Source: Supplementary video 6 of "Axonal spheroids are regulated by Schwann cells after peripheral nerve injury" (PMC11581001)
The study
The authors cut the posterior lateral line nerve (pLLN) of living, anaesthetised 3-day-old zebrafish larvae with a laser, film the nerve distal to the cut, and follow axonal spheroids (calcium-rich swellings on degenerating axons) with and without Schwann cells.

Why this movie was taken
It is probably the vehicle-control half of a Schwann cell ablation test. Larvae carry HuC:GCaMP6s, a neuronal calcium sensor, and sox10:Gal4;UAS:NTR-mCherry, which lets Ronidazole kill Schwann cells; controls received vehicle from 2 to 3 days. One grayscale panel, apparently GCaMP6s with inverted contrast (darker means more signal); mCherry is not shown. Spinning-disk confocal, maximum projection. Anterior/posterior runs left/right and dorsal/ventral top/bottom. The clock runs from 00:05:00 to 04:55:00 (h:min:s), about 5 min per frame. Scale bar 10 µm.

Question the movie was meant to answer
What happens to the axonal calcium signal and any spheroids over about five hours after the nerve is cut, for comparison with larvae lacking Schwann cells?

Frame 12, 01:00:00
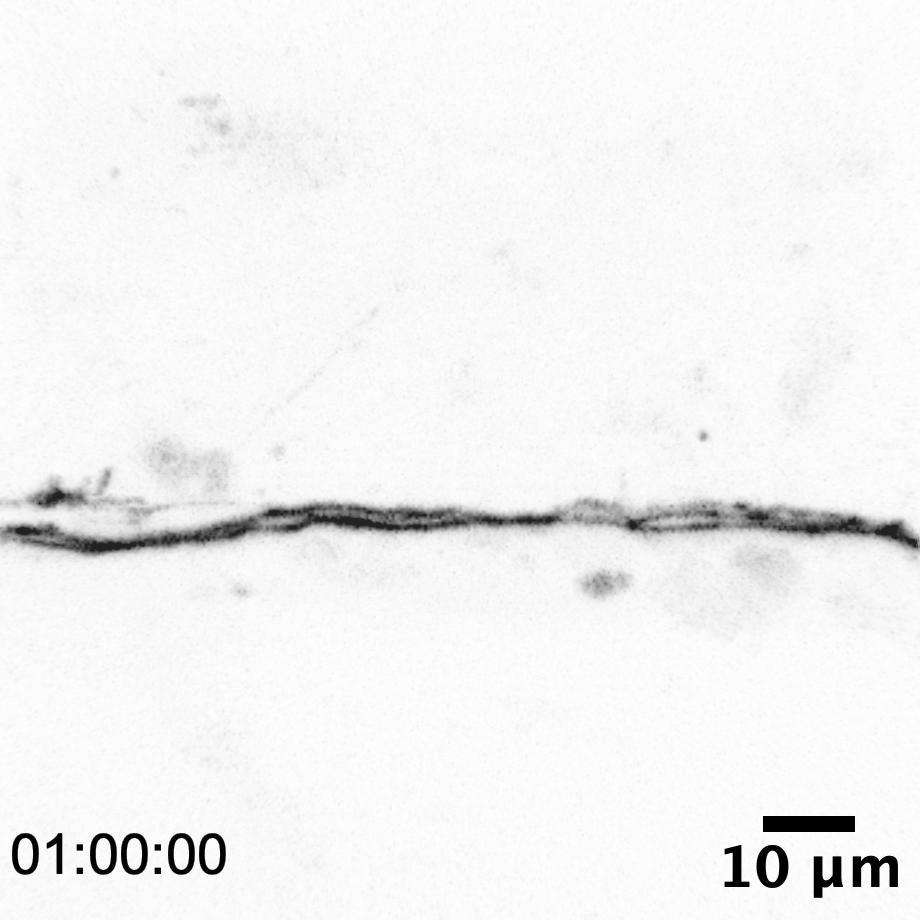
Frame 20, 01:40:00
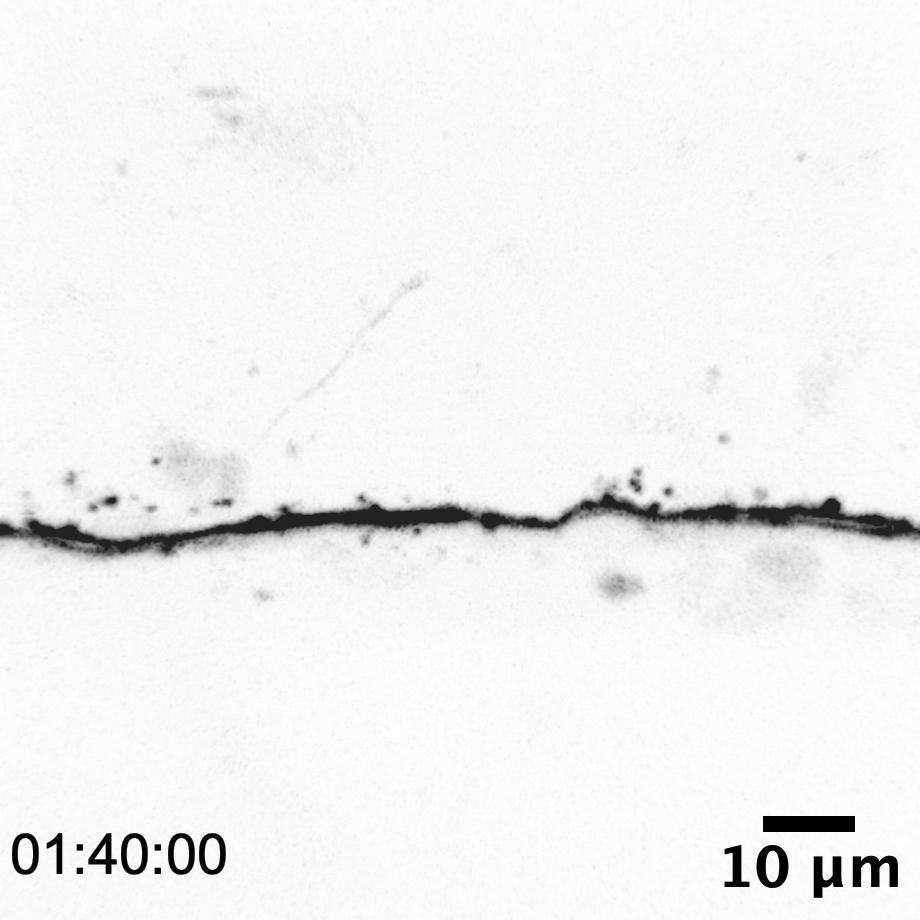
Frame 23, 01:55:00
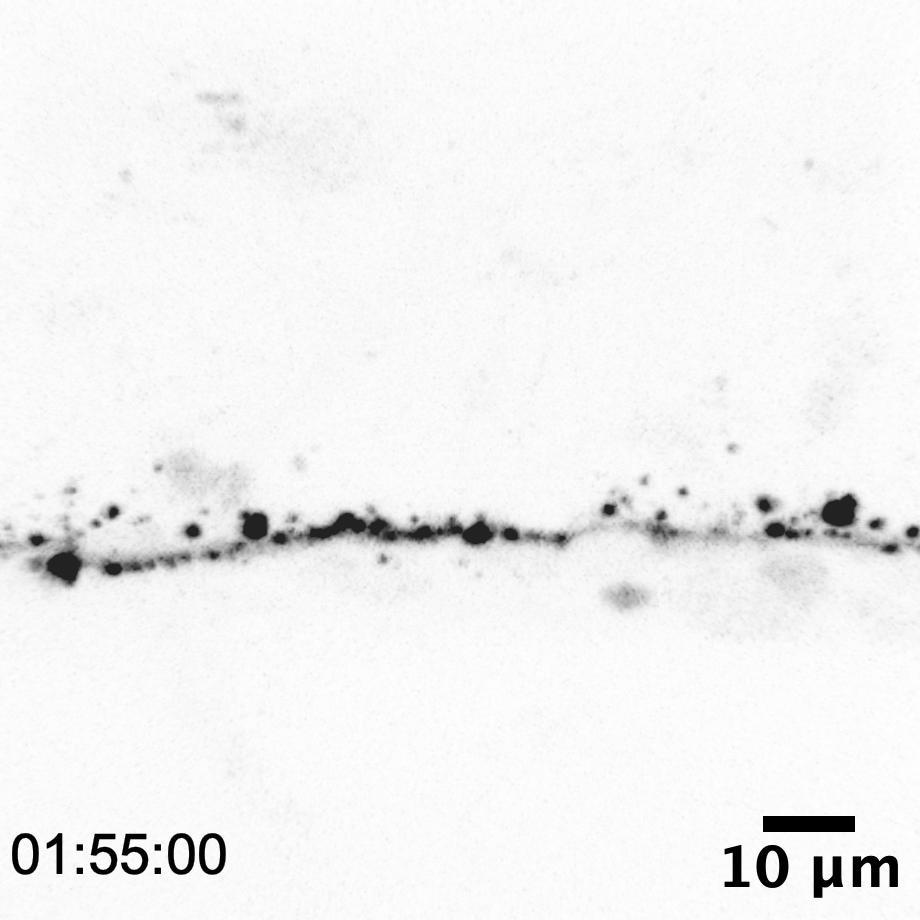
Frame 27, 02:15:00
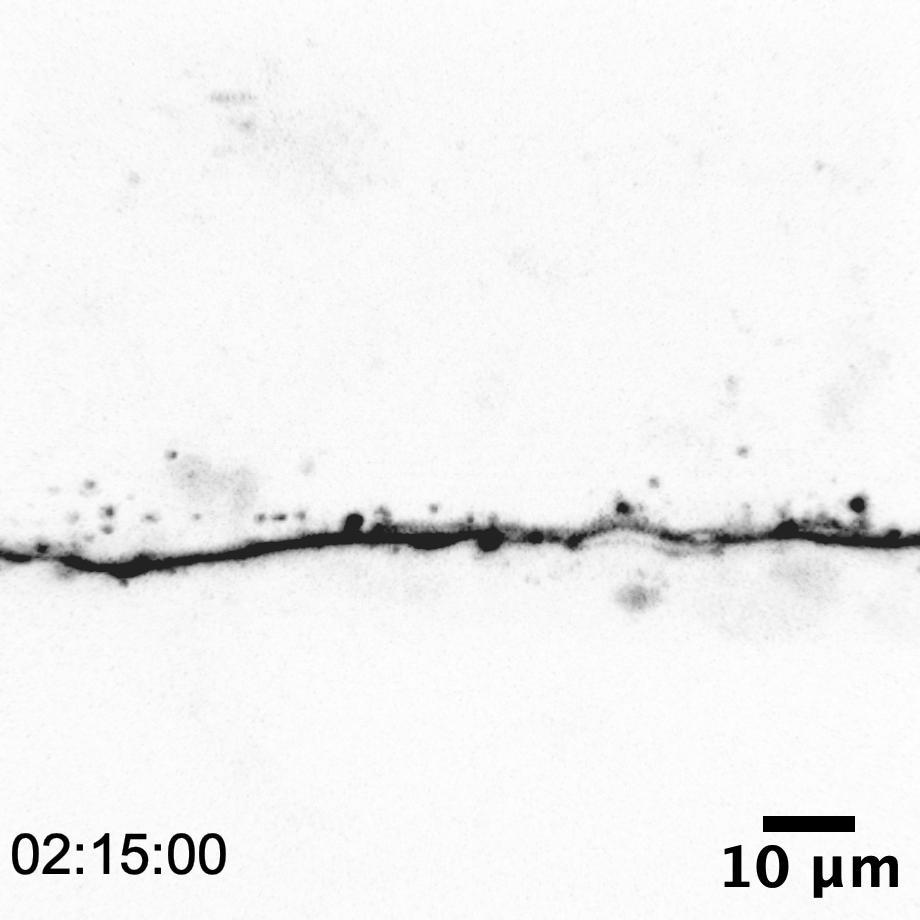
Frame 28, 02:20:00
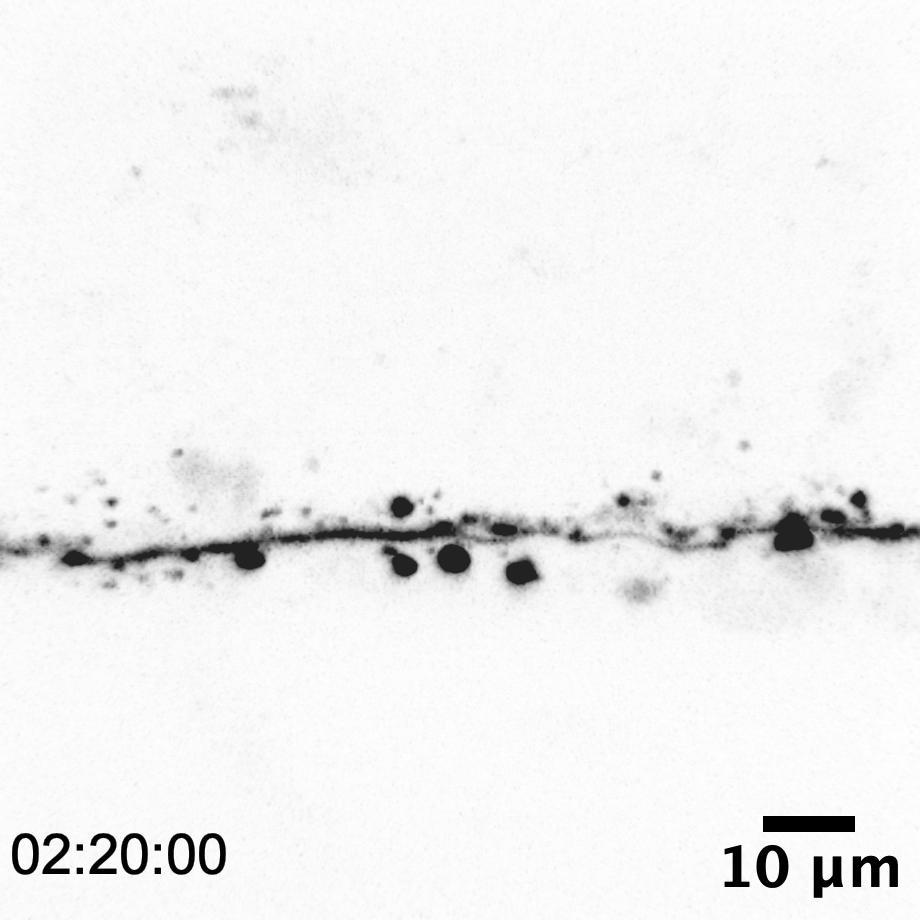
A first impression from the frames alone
Cohorts of axons load calcium and collapse in turn, at nearly even spacing of about 35-40 minutes. Seen: smooth high-GCaMP6s cables peak near 01:00-01:10, 01:40, 02:15, 02:50 and 03:30. Each beads or swells within about 5-25 minutes, and a new smooth strand then rises among the debris of the last. Known: neighbouring cut axons can fragment at different times. Inference: independent axon timers should give scattered failures, whereas grouped and evenly spaced episodes suggest discrete axon classes or coupling. For example, potassium, calcium or other contents released by one collapsing group could stress the next, with a refractory or depletion time between. Fewer axons at each step could explain why the last strand is thin. Against this: there is one nerve, five events, 5-minute sampling and saturation, and axons are not resolved. Some axons may also load and recover before their final episode.

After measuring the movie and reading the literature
Cut nerve fibres fail in several successive rounds
In one fish nerve without Schwann cells, cut fibres filled with calcium and beaded in five visible rounds, but the 25-45 minute spacing was not seen in the two other full-length nerves and can arise from fibres failing independently, so neither a clock nor a link between fibres is shown.

Untested first: axons in this movie are not individually labelled, so no measurement here can show that rounds are different axons, or that one round causes the next.

What is seen: a cut lateral line nerve stays quiet from 10 to 55 min, then shows five rounds of smooth, calcium-bright strands that bead or swell. Peaks fall near 65-75, 100-105, 135-140, 170 and 210-215 min. All five are visible by eye and stable in 11 of 12 analysis settings. Gaps are 25-45 min, looser than first stated. A nearby dim cell stays steady and no frame is repeated, so focus or gain is not the cause.

The movie is not the vehicle control: the Ronidazole row of Figure 6a matches it, so this nerve lacks Schwann cells.

Across the five other movies, serial rounds are distinct in two and weak in one (media-6). The 35-40 min spacing recurs in neither full-length movie. Media-4 is fairly even at about 25 min under some settings and uneven under others; media-6 is uneven.

Must even spacing mean classes or coupling? No. Independent failures, blurred by pulse width, give five-peak traces with mean intervals of 31-35 min and equal or better evenness in 6-21% under a stricter model. But several results go the other way. Five peaks are themselves uncommon in many of these runs. A tuned 37-min clock yields five peaks more often, although it predicts deeper troughs than seen. Three separate axons starting within 5 min of the first has a 1-14% chance, and two or three strands did light together at 60 min. The evenness test also has little power with four intervals. Independence is therefore the simplest account, at about 60%, not a proven one. Shared latencies by axon class are next; coupling and reloading are less likely. Strands that lit in frame 1 dimmed again, so reloading exists at least early.

The source paper takes several transients per larva for granted, and Figure 1c shows one ending in fragmentation. It averages counts over fish (Figure 6b) and I found no timing of rounds; per-fish plots in media-9 could not be seen. The nearest earlier result is Villegas 2012 (PMC3780720): fragmentation timing varies widely between axons in this same nerve, and Schwann cell loss does not change it. Mouse axons also fail asynchronously (PMC549193).

What is left as new is the timing of five rounds in one nerve. Single-axon labelling and many nerves would be needed to test grouping or coupling.

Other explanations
1. Discrete classes (calibre, target, age) with shared latencies. For: two or three strands at 60 min, 1-14% by chance if these are separate axons. Against: times differ among nerves; no class label; parallel strands could be branches of one axon. About 18%.
2. Coupled failure: one group's contents hasten the next. For: deep troughs; conditioned medium from injured axons promotes degeneration in culture; media-4 also looks fairly even at about 25 min under some settings. Against: no common delay (about 35 min here, about 25 in media-4, none stable in media-6); nothing perturbed. About 12%.
3. The same axons load, recover and reload. For: strands bright in frame 1 dim by 10 min; cables retake nearly the same path. Against: later rounds leave debris and cables vanish by about 220 min. About 9%.
4. Focus, gain or repeated frames. Against: steady nearby cell, no repeated frames, shape change. Under 1%.

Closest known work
Nearest: PMC3780720 (Villegas 2012, passages opened). Same nerve, 3 dpf: timing and progression of fragmentation 'varied widely from axon to axon', sometimes synchronous along the fragment; Schwann cell loss does not change timing. Differs: GFP, not calcium. 
PMC11581001 (source, opened): same nerve and sensor, several transients per larva; does not report their spacing. 
PMC549193 (passages opened): mouse axons fragment abruptly and asynchronously; fixed times, no calcium. 
PMC7508847 (passages opened): culture; calcium spheroids rupture and release material that promotes degeneration; no rounds in a nerve. 
PMC8973397 (abstract only): calcium rises just before fragmentation. 
Left as new: only the measured times of five rounds in one nerve.

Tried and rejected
Lane assignment by perpendicular kymographs failed: reference tracking jumped and strands overlap. Strand counts could not show fewer axons per round. My earlier statement that the rhythm does not recur is narrowed: 35-40 min does not recur, but media-4 is fairly even at about 25 min under some settings. My claim that media-6 shows clear rounds is weakened. My null was generous: it assumes uniform failure times and a guessed pulse; the added tests (fixed first onset, saturation, trough depth, clock comparison, strand coincidence) include results against independence, listed under best explanation. Focus, gain and repeated frames rejected as causes. Six literature searches of open papers only.

